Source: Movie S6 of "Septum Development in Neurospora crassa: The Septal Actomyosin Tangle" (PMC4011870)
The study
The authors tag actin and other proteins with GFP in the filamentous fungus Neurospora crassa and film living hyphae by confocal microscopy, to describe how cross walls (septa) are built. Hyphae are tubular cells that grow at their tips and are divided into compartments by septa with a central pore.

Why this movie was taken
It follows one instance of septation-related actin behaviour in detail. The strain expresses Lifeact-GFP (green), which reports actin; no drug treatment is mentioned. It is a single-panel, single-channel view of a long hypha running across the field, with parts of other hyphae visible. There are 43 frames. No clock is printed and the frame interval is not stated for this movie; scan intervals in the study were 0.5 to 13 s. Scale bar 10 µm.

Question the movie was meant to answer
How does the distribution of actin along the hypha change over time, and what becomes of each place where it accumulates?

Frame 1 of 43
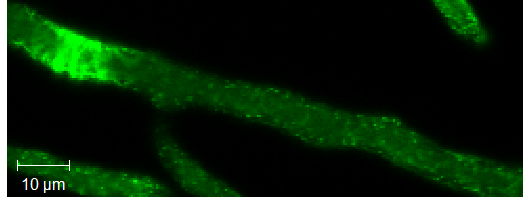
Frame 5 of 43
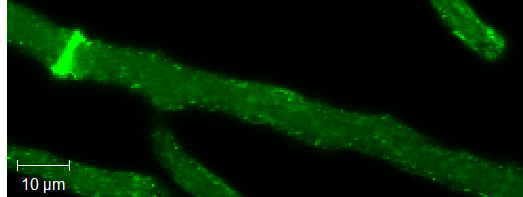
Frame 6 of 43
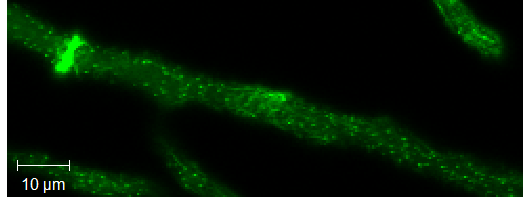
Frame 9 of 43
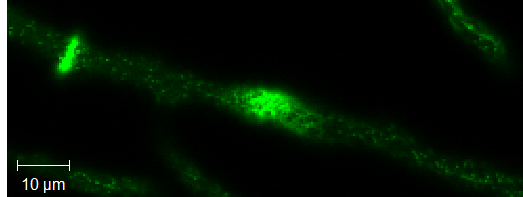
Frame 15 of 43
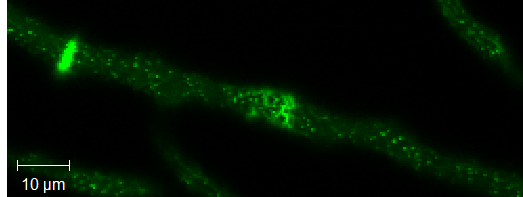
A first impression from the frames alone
Actin surges recur roughly every ten frames, even as the active site moves. By eye, tangle signal is high near frames 1-2, 10-11, 19-20, 31 and 39-40, and low near 5 (first site condensed), 15-16, 26-27 and 35. The notes treat surges as local to the second site, but the newer tangle also thins at 35 and refills by 39-40, at about the same spacing. Peaks occur in both dim and bright overall frames (frame 10 is dim elsewhere), so a common focus or gain change is not a simple explanation. Inference: an excitable or oscillating cue, perhaps Rho-formin feedback, Ca2+ or a cell-cycle kinase, could pace assembly across sites. With few cycles, saturation and unsampled frames, this is tentative.

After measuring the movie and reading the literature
Actin surges are real, but no steady beat
In this fungal filament one actin tangle clearly thinned and swelled again before failing to become a cross wall, but the apparent ten-frame rhythm across sites mixes different building steps with drift and resetting of the microscope focus, so no internal clock is shown.

Neurospora builds a cross wall by assembling a tangle of cortical actin cables, then condensing it into a ring. The reader proposed that tangles surge every ten frames, as if paced by a clock that outlives any one site. The test that claim needs, a period that survives focus correction, came out negative: autocorrelation at nine frames falls from 0.25 to about zero.

What is seen is narrower. Summed tangle signal does peak at frames 2, 11, 20, 30 and 39. At one of three sites, the second, a tangle builds, thins, swells again and then disappears. Its thinning holds between frames of equal focus (345 against 139), and its regrowth continues 1.8-fold after the focus reset while a neighbouring hypha dims. The pattern survives every threshold tried.

The rest is less secure. The focal plane drifts towards the cortex and resets at 16/17, 24/25 and 35/36, with an opposite change at 5/6; tangle-free hyphae brighten about two-fold at the three resets. Three of four lows sit just before a step, and there is one peak per focus cycle. Because tangles form a cortical shell, a sweep of focus could itself make a peak. It cannot be the whole story: peaks occur at differing focus values and the branch tangle does not peak at frame 39. The third-site low at frame 35, which carried the beat to the new site, is 10-53% deep depending on method and has no focus match. It is probably partly real.

The maxima are also unlike events: a condensing tangle, a fresh one, its regrowth, a tangle further along, and that one before condensation. A process lasting minutes at successive sites needs no pacemaker. In Movie S1 three of three sites surge once, about 24 frames apart; Fig. 1B spaces septations about 6.5 min.

In Movie S4 the first site probably refills too, and succeeds: area outside its ring grows from 1483 to 2362 pixels, although the tangle does not lengthen and focus is drifting. So refilling is seen clearly once, probably twice, and not at three sites in S1 or one in S2. Its cause is untested; nothing here reports Rho, calcium or a kinase.

The source paper is the nearest result. It describes this movie as ring abortion followed by reassembly elsewhere, and Fig. 4B shows the thin 5:00 and full 6:30 tangles without remark. No period is given in passages or figures viewed. Verdict: surges confirmed, regularity unproven and partly produced by focus, clock unsupported.

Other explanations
1. Focal plane alone, each drift sweeping through the cortical tangle and giving one peak per cycle. For: one peak per cycle, 3-5 frames after each step; rises at f17-20 and f36-39 occur as focus drifts cortically; tangles are a cortical shell (Fig. 3A). Against: peaks occur at different focus proxies (neighbour 29, 38, 41, 34); second site differs 2.5-2.6-fold at matched focus; the branch tangle does not peak at f39 (area 1014, 1104, 878, 954, 869 over f36-40). About 0.1 as sole cause; a certain contributor.
2. Shared oscillating cue (Rho-formin, Ca2+, kinase). For: near-even spacing, repeat surges. Against: correlation lost after correction; S1 sites surge once each, maxima f35, 58-59, 84, with septations about 6.5 min apart in Fig. 1B. S4 maxima at 8, 23, 34, 50 could look semi-regular (15, 11, 16 frames), but 34 is on a focus step and 50 follows one. The paper says tangles form without BNI-1 or BUD-4 present. No reporter imaged. About 0.05.
3. A local second assembly wave at an unstable site, without a clock. For: second site here; S4 site 1 f17->23. Against: 0 of 3 S1 sites; cause unknown. It can coexist with the best explanation; about 0.25 as a distinct recurrent behaviour.
4. Bleaching: later maxima are not weaker than earlier ones and cytoplasm is 50 at f43. Below 0.02.

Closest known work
PMC4011870 (source, opened) is nearest: same movie, successive tangles, one abortion and shift; Fig. 4B contains the thin and refilled tangle. Left as new: only the remark that a tangle can refill at one site; no rhythm.
PMC3998894 (opened at keyword passages): Neurospora Lifeact, wild-type tangle coalesces to a ring in 2-3 min; mst-1 mutant mis-organised; no repeated surge found in passages.
PMC5133687 (review, opened at keyword passages): restates the tangle.
PMC2654139 (opened at keyword passages): actin from a disrupted animal contractile ring is reused in a new ring; forced, not periodic.
PMC9000090, PMC4905281 (search abstracts only, not opened): excitable or pulsatile Rho-actin cortex elsewhere.

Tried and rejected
Duplicate frames: none by frame difference. Period by autocorrelation on raw, normalised, residual and area traces: negative after correction. Surrogate smooth noise: the few traces with 5 or more peaks were as regular 17-33% of the time; weak, because such traces were rare (2% or fewer). Focus-matched pairs: positive for the second-site fall, no match for f16 or f34-35. Threshold robustness: second-site regrowth holds at all thresholds; third-site dip also persists, which went against my first estimate of 10-15%. S4 site 1: area outside the ring 1483->2362 over f17-23, but it dips to 1911 at f22, length does not grow (138->140 px), and focus is drifting cortically, so only probable. S4 site 2 rejected as f46->47 changes plane. S5 trace gave peaks at 12, 28, 37, 51 in a noisy label; not used, since the region includes background and ring. Literature searches found no septal actin oscillation.

